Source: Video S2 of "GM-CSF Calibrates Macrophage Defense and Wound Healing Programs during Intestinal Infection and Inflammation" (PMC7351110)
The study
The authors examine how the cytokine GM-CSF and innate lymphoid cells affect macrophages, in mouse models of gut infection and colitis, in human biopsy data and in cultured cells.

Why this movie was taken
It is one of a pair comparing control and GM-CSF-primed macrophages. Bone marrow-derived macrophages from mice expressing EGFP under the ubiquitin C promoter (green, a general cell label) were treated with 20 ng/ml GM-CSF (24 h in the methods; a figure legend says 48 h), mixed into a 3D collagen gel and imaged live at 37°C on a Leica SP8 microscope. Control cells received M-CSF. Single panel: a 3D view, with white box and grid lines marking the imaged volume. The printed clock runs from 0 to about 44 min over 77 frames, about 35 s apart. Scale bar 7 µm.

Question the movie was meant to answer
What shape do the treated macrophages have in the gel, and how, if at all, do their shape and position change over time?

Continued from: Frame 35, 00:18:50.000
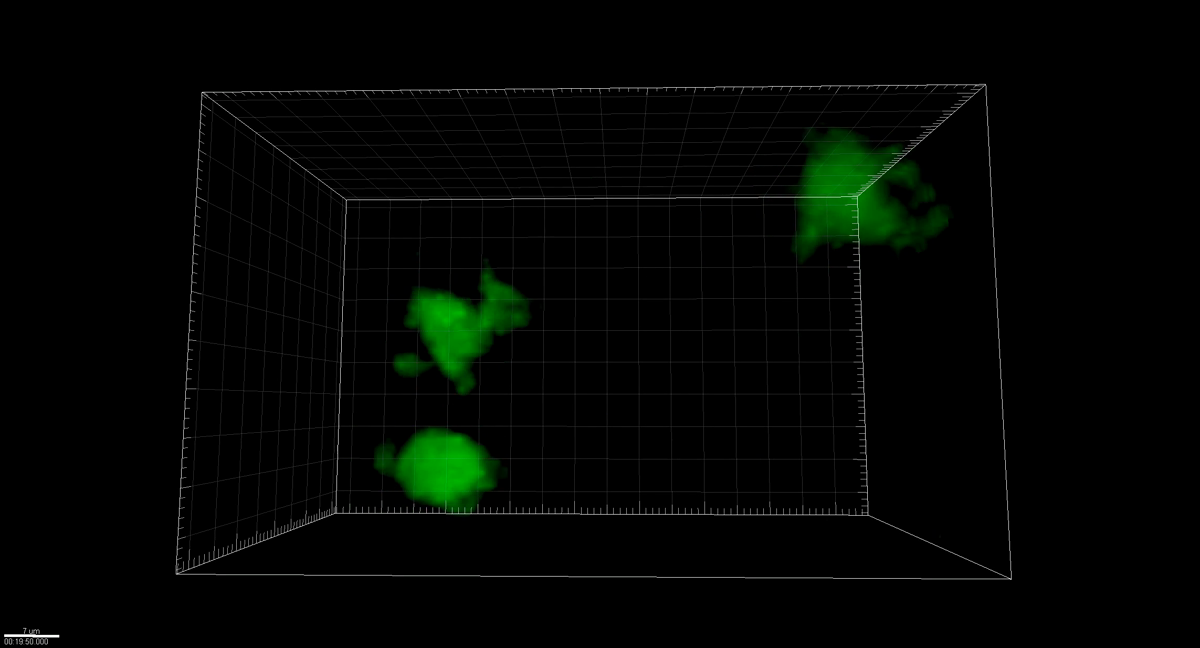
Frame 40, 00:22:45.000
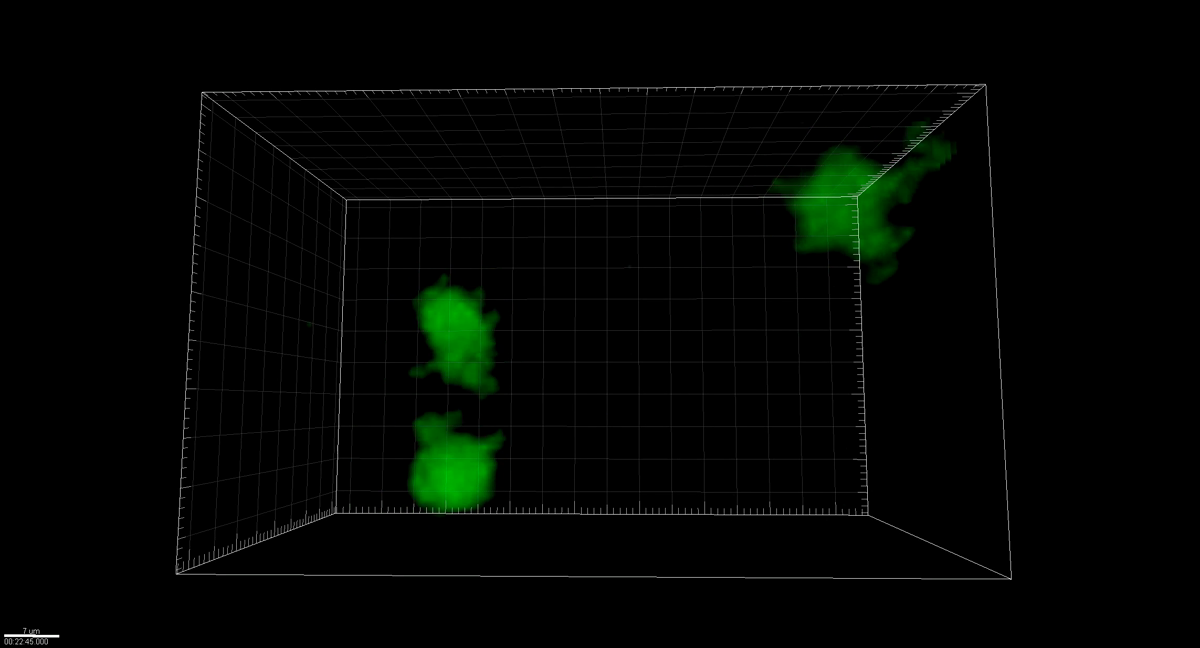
The two neighbouring macrophages reverse roles: the upper one reels in its arms while the lower one starts reaching toward it. The upper cell's necked knob refills into a broad lobe by 21:00, so it was not simply retracting, then narrows over about 70 s into a straight process roughly 8 µm long. Its tip then pulls back nearly 6 µm within 35 s. Slow extension and abrupt withdrawal suggest that any grip on collagen failed and actomyosin reeled the arm in. The fan on the other flank thickens into a knob, thins to a finger and is absorbed, leaving a compact body with short spikes.

The lower macrophage absorbs its side process by 21:35, rounds up, then grows a broad lobe and a spike on the side facing its neighbour. This could be mutual attraction or a chance choice of site; a gap remains. The far cell regrows a neighbour-facing arm by 20:25 and replaces its outer branches, so its earlier asymmetry did not last. No body clearly travels.

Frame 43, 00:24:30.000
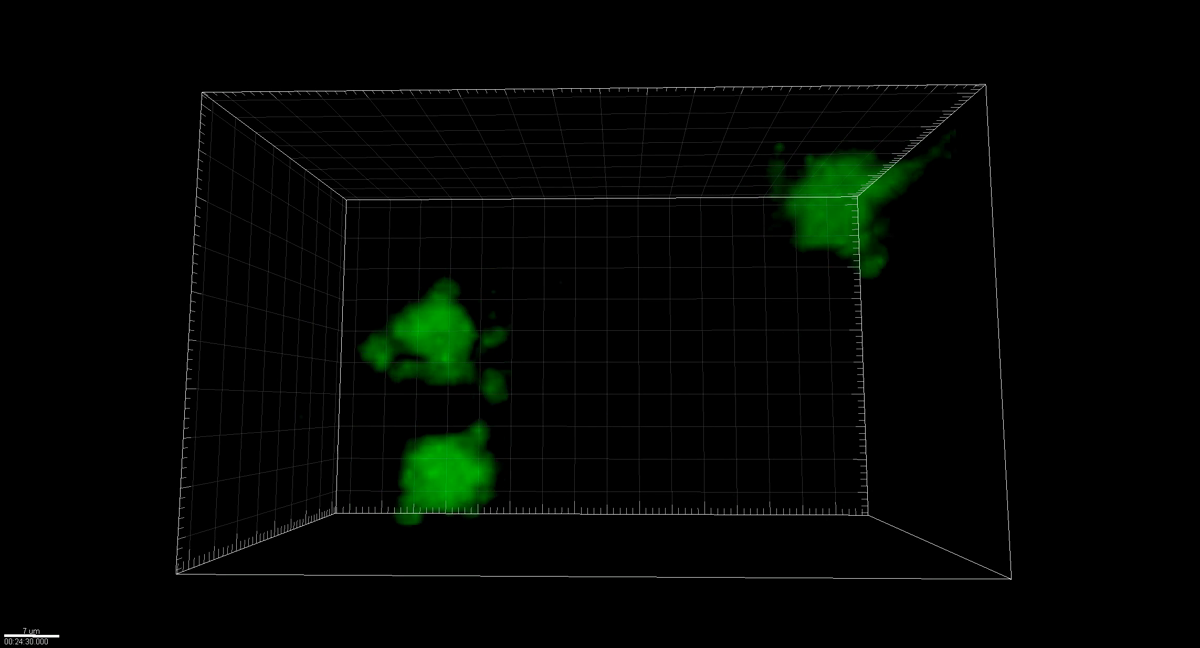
The upper macrophage switches back from retraction to protrusion, while the lower one cancels its reach, so the role reversal lasts under a minute. On the upper cell, a ragged flank edge at 23:20 becomes a thick arm within 35 s, as knobs and a side process emerge elsewhere. By 24:30 the foot has shortened, leaving its tip and the side process as apparent islands. These are probably still tethered by necks too thin to see, perhaps because the tips grip collagen while cytoplasm drains back; shed fragments cannot be excluded. The flank arm becomes a knob beside a second arm.

The lower macrophage flattens its neighbour-facing lobe by 23:20 and rounds up, then raises small knobs on both its near and far sides, which weakens the case for directed attraction.

The far cell's outer arms curve into a loop around a dark space by 23:55, but the loop has opened 35 s later. With no internal vacuole visible, transient ruffling or probing around a fibre fits better than uptake. No cell clearly travels.

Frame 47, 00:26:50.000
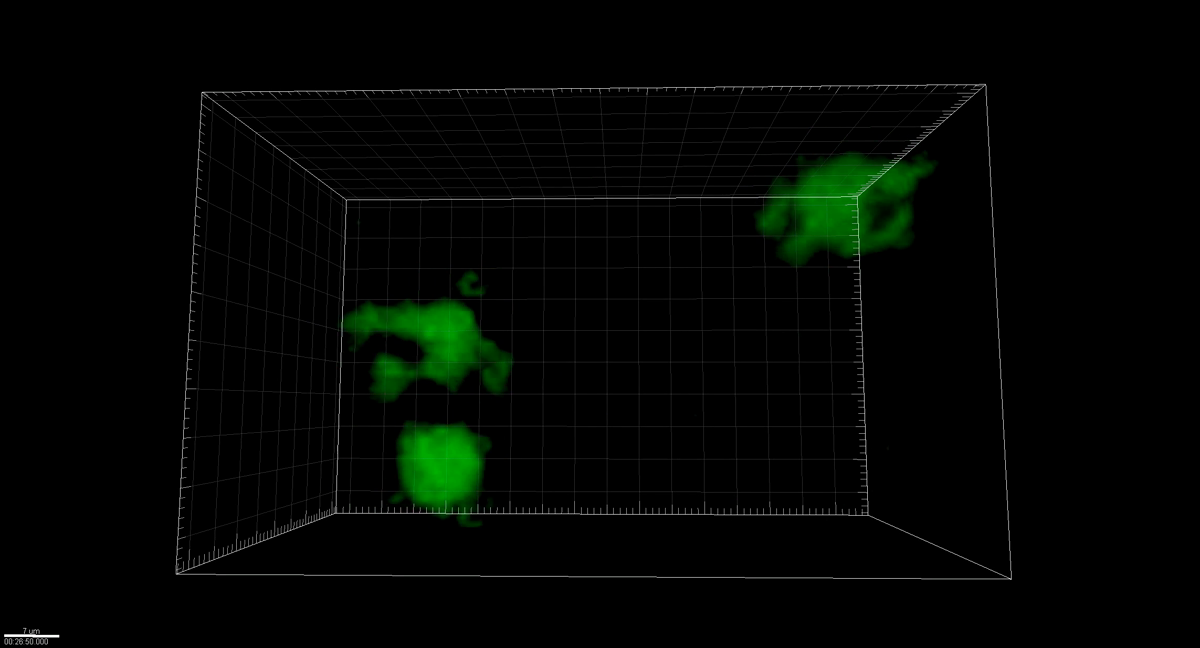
The upper macrophage spends its compact body on new arms while the lower one pulls its own in, so the two are again out of step. The upper cell sends fine spikes from one flank by 25:40. By 26:50 these are a thick arm about 10 µm long and a blunt knob beneath it, with a dark gap between. Spike first, bulk later again suggests actin-built extension followed by cytoplasmic flow, and the body narrows as the arms fill.

The apparent islands on the other flank rejoin the body by 26:15, so they were tethered, not shed. The knob at the far end sits on a visible stalk at 25:40, then looks cut off and curled, probably on a neck too thin to see.

The lower macrophage enlarges both knobs until 25:40, narrowing the gap to its neighbour, then withdraws them within 70 s and rounds up, probably by cortical contraction. The far cell re-forms arms around dark spaces and regrows a curved neighbour-facing arm. No body clearly travels.

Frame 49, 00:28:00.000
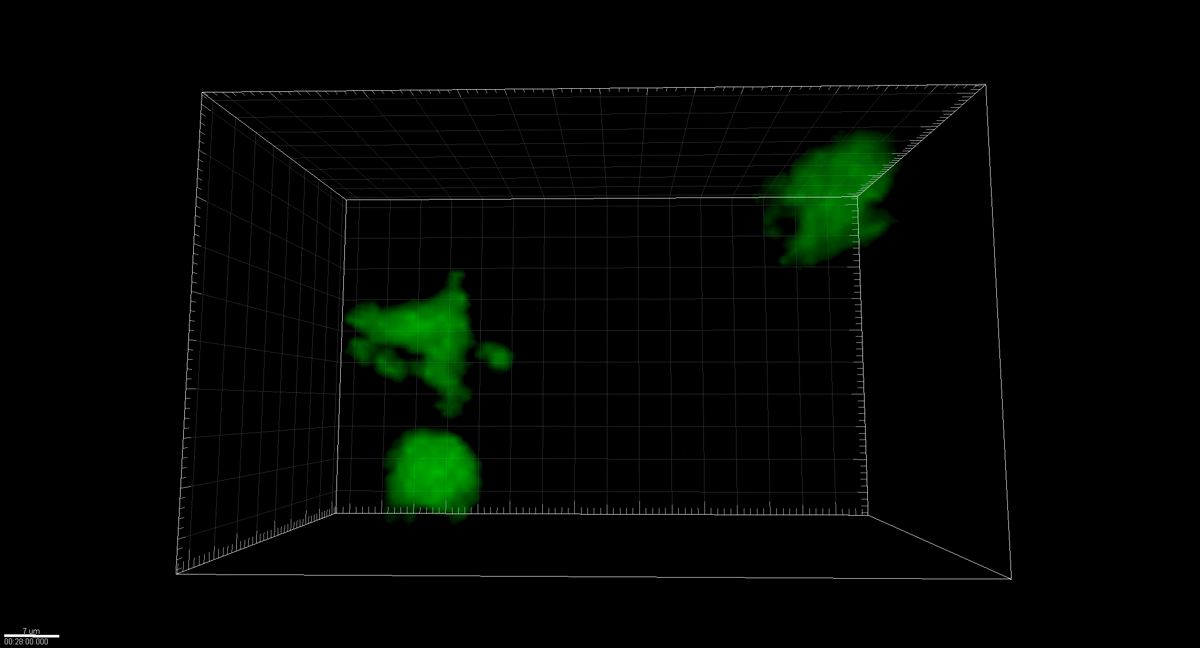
The upper macrophage reinforces several arms at once and becomes star-shaped instead of choosing a front. The curled piece at its far end becomes a compact patch, then joins the body through a tapering process by 28:00, so it was probably tethered rather than shed. At the opposite end, the body draws out into a foot that gains roughly 3–4 µm over 70 s and stops about 2 µm short of the neighbour. The thick flank arm spreads a two-lobed tip, then fills at its base, again suggesting actin-built extension followed by cytoplasmic flow. The other flank arm forks, then shrinks to a knob, probably on a dim neck.

The lower macrophage absorbs its small hooks and becomes a smooth dome with only short basal bumps, probably as cortical contraction dominates, so it does not answer the upper cell's approach.

The far cell largely collapses its looped arms and, in the last 35 s, stretches obliquely into a broad outer lobe. The loops left no visible vacuole, which again favours ruffling over uptake. Its mass has shifted outward, but sustained travel is not yet shown.

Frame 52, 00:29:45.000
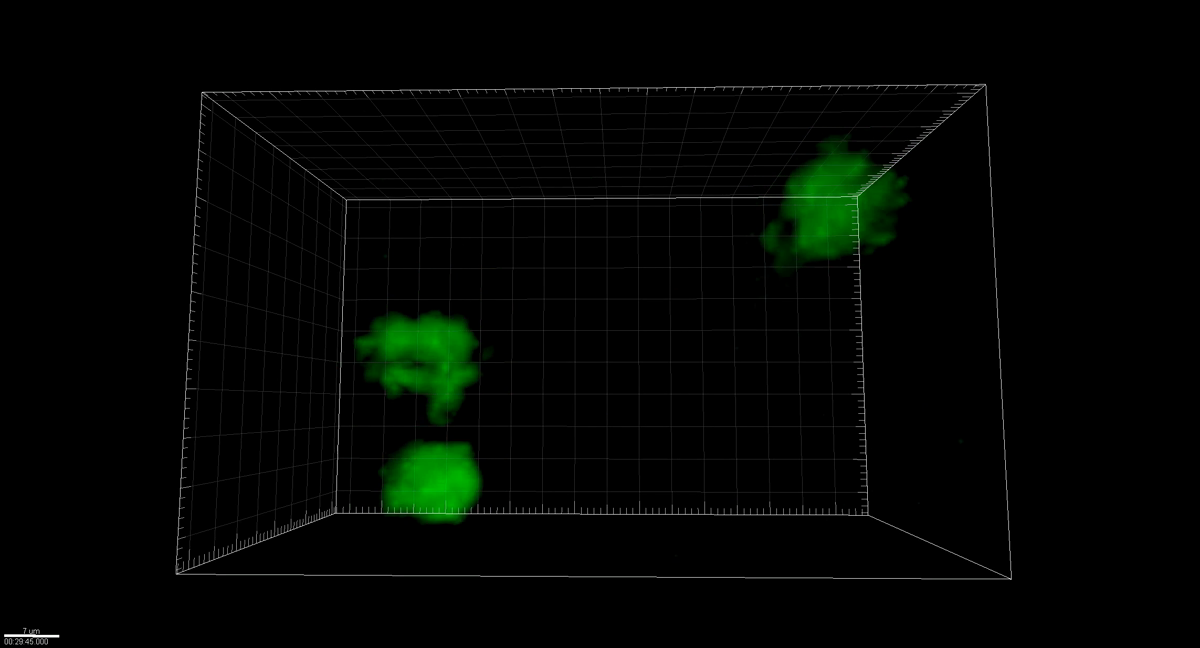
The upper macrophage collapses its star shape and pulls most of its cytoplasm back into the body, so reinforcing several arms did not lead to travel. Within 35 s its far spike and thick flank arm are largely withdrawn, the far end by about 4 µm, probably by actomyosin contraction after weak grip failed. The opposite knob shrinks, reappears joined to the body by a short process at 29:10, and is almost gone by 29:45, so it was tethered.

The foot toward the neighbour survives, thinning at 29:10 and then thickening, perhaps because it has better grip or continuing actin assembly. Its tip gains only about 1 µm, and all three cells shift 1–1.5 µm the same way in the last 35 s. The foot therefore probably held its length, and the body's final shift toward the neighbour is most likely gel or stage movement. The lower flank processes join the foot's base around a dark slot, but no sealed compartment is shown.

The lower macrophage raises a brief bump toward that foot, then flattens this side, leaving a gap of about 2 µm. The far cell replaces its oblique lobe with an inward tail, then rounds into a frayed mass; its earlier outward shift was redistribution, not sustained travel.

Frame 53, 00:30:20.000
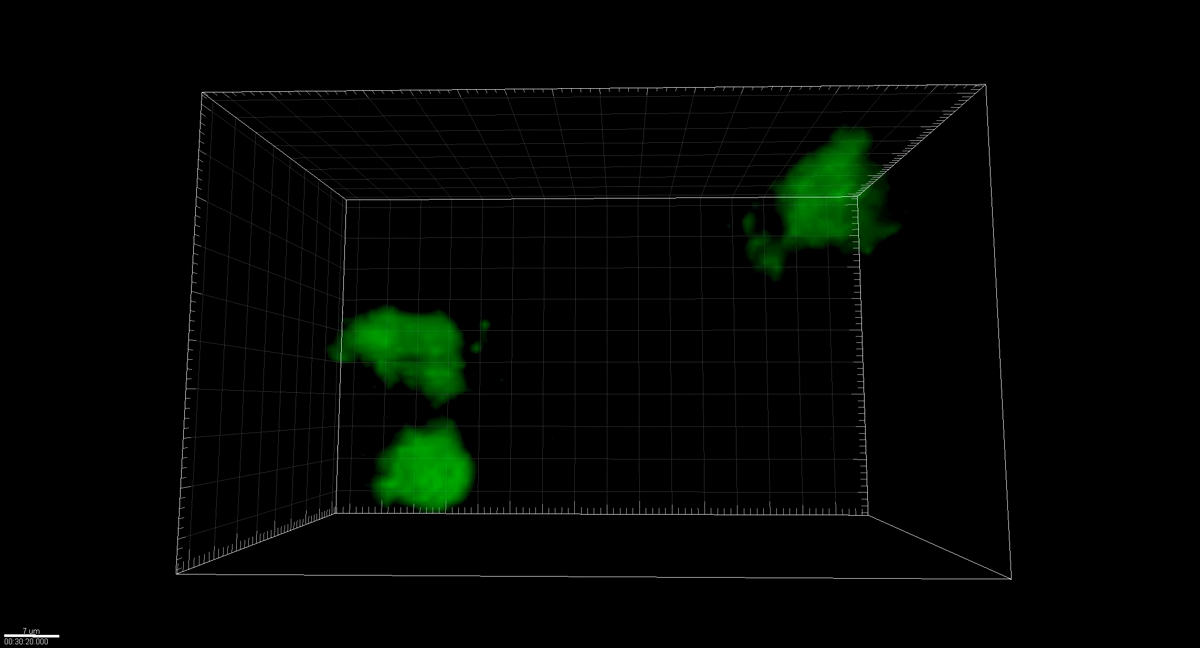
The upper macrophage redistributes its mass along a new axis, while the lower one extends slightly toward it. Within 35 s the upper cell's flank arm regrows by about 2–3 µm as a broad, tapering process. All three cells move 1–1.9 µm back in nearly the same direction, reversing the shift of the previous 35 s, so gel or stage movement explains much of the displacement and migration is not established. Allowing for that, the foot toward the neighbour shortens by only about 1 µm as its base widens. Such a small retreat says little about how well it grips collagen. The dark slot beside that base fills in without a visible vacuole, which fits folds merging rather than uptake. Two small islands off the opposite flank are probably tips on dim tethers, though shed fragments remain possible.

The lower macrophage raises a blunt lobe about 1 µm beyond its body's own shift, and a knob at its base. A gap of roughly 2 µm remains, almost unchanged.

The far cell condenses its frayed edge into an outer lobe and a side spike, leaving its neighbour-facing arm apparently cut off.

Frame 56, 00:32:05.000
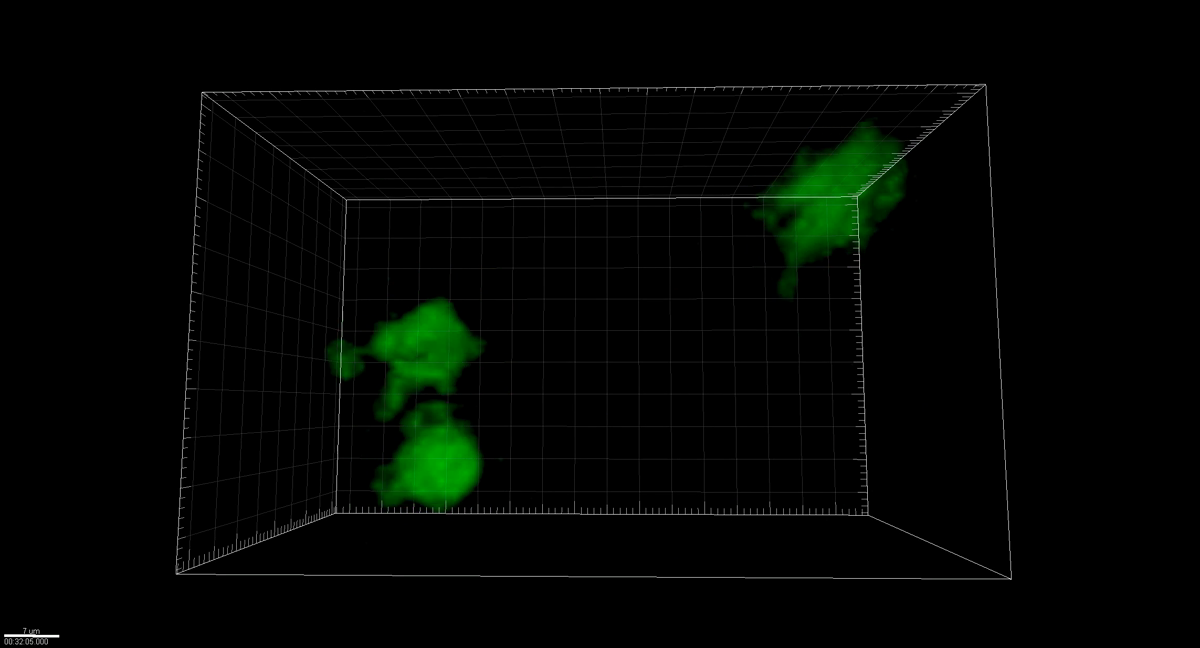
The neighbouring macrophages nearly meet, back off, then reach again by different routes. At 30:55 the upper cell has two legs, one within about 1 µm of the lower cell's lobe. By 31:30 the legs have merged into a broad base and the lower cell has rounded up, leaving faint specks in the gap, perhaps remnants of a dim process. Within 35 s the upper cell extends a new leg, about 4 µm long, while the lower raises a thin, frilled lobe, probably an actin-driven ruffle. They end side by side, about 1 µm apart and without clear contact.

The upper cell's flank arm drains into a knob on a fine neck, yet from 30:55 its tip hardly moves relative to the other cells as the body draws away. This is better evidence that a tip can grip collagen while actomyosin pulls cytoplasm back.

The far cell reabsorbs its apparently detached arm, so that piece was tethered, then stretches obliquely and extends a slender leg. In the last 35 s all three cells slide 1–1.5 µm together, again as gel or stage movement would produce, so sustained travel remains unproven.

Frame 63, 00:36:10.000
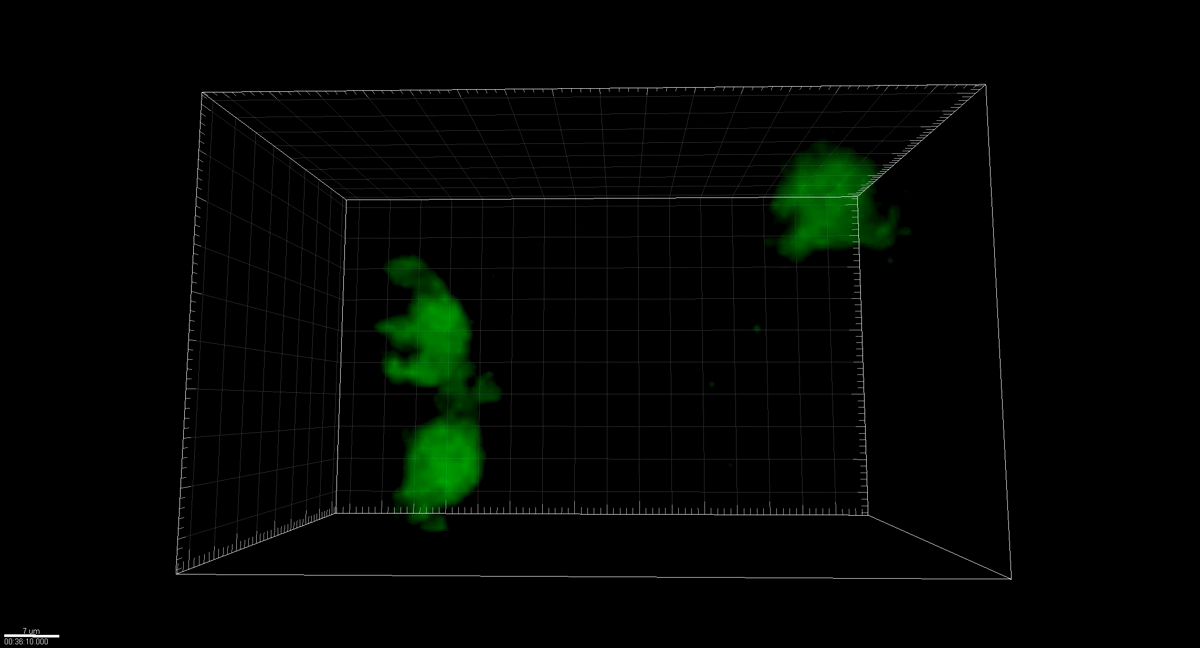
The upper macrophage swaps its sideways arms for a long axis through its body, and the two neighbours are joined twice by thin EGFP links. Its necked knob refills into a tapering arm by 32:40, then shortens over the next 35 s, so any grip there was brief. A roughly 4 µm spike on the opposite flank comes and goes just as fast.

At 34:25 a slender strand several micrometres long spans the gap, running from the upper cell's flank to the near corner of the lower cell. At 35:00 it is a frilled process meeting a thin hook from the lower cell, and by 35:35 the link has broken into faint pieces. Both cells may contribute, since EGFP cannot mark the boundary. By 36:10 a broader faint bridge with a side knob fills the gap, its owner again unclear; contact or overlap in depth are both possible. Links lost within about a minute suggest weak adhesion.

In the last 35 s a hooked arm about 4–5 µm long extends from the upper cell's far end. Such opposed extension stretches the cell without committing it to a direction.

The lower macrophage otherwise rounds up, then elongates with a small basal foot. The far cell withdraws its slender leg and cycles through outer arms. No body clearly travels.

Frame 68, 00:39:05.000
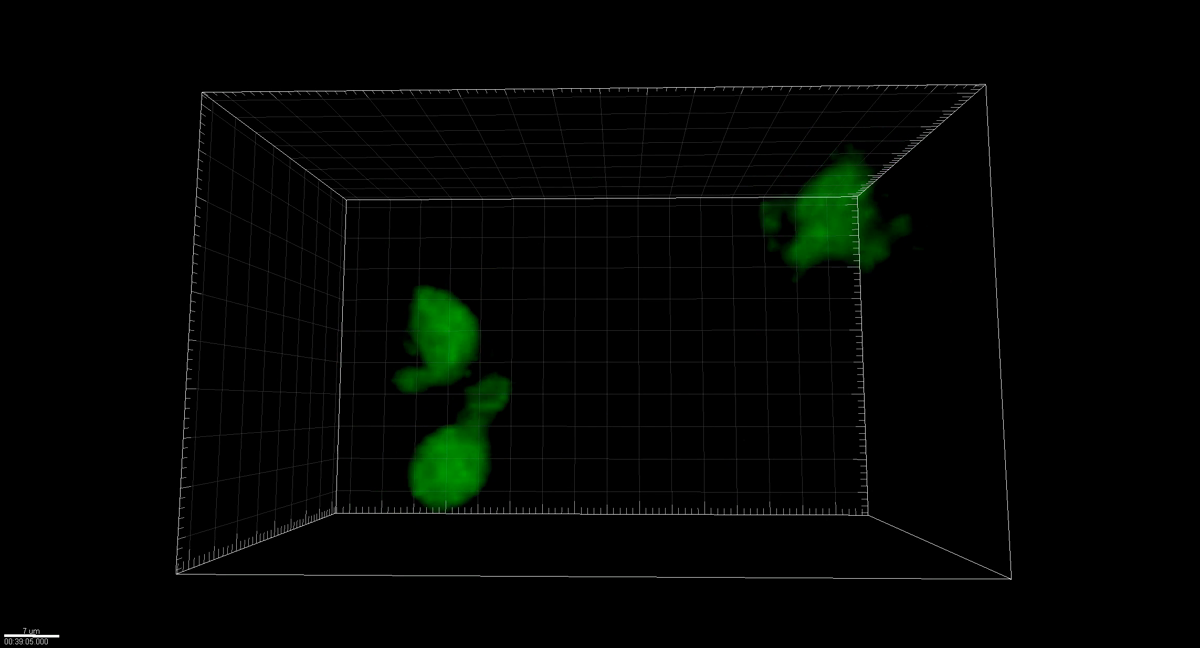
The two neighbouring macrophages trade roles again, the upper one contracting while the lower one sustains a reach toward it. By 37:20 the upper cell absorbs its side arms and straightens into a spindle about 19 µm long. It then reels in its far tip, shortening to about 14 µm by 39:05. Its near end stays in place, so actomyosin probably pulled in a weakly gripped end instead of hauling the cell forward. A new side foot, about 4 µm long, forms at its base in the last 35 s.

The faint process between them separates from the upper cell and, from 37:20, is joined to the lower one, so by then it belongs to the lower cell. It thickens into a club about 8 µm long, probably as cytoplasm enters an actin-built extension. A thin link to the upper cell appears at 38:30 but is gone 35 s later, so that touch was brief.

The lower cell otherwise rounds up and absorbs its basal foot. The far cell re-forms arms on both sides. EGFP dims in all three cells together, so the thinnest processes may now go unseen. No body clearly travels.

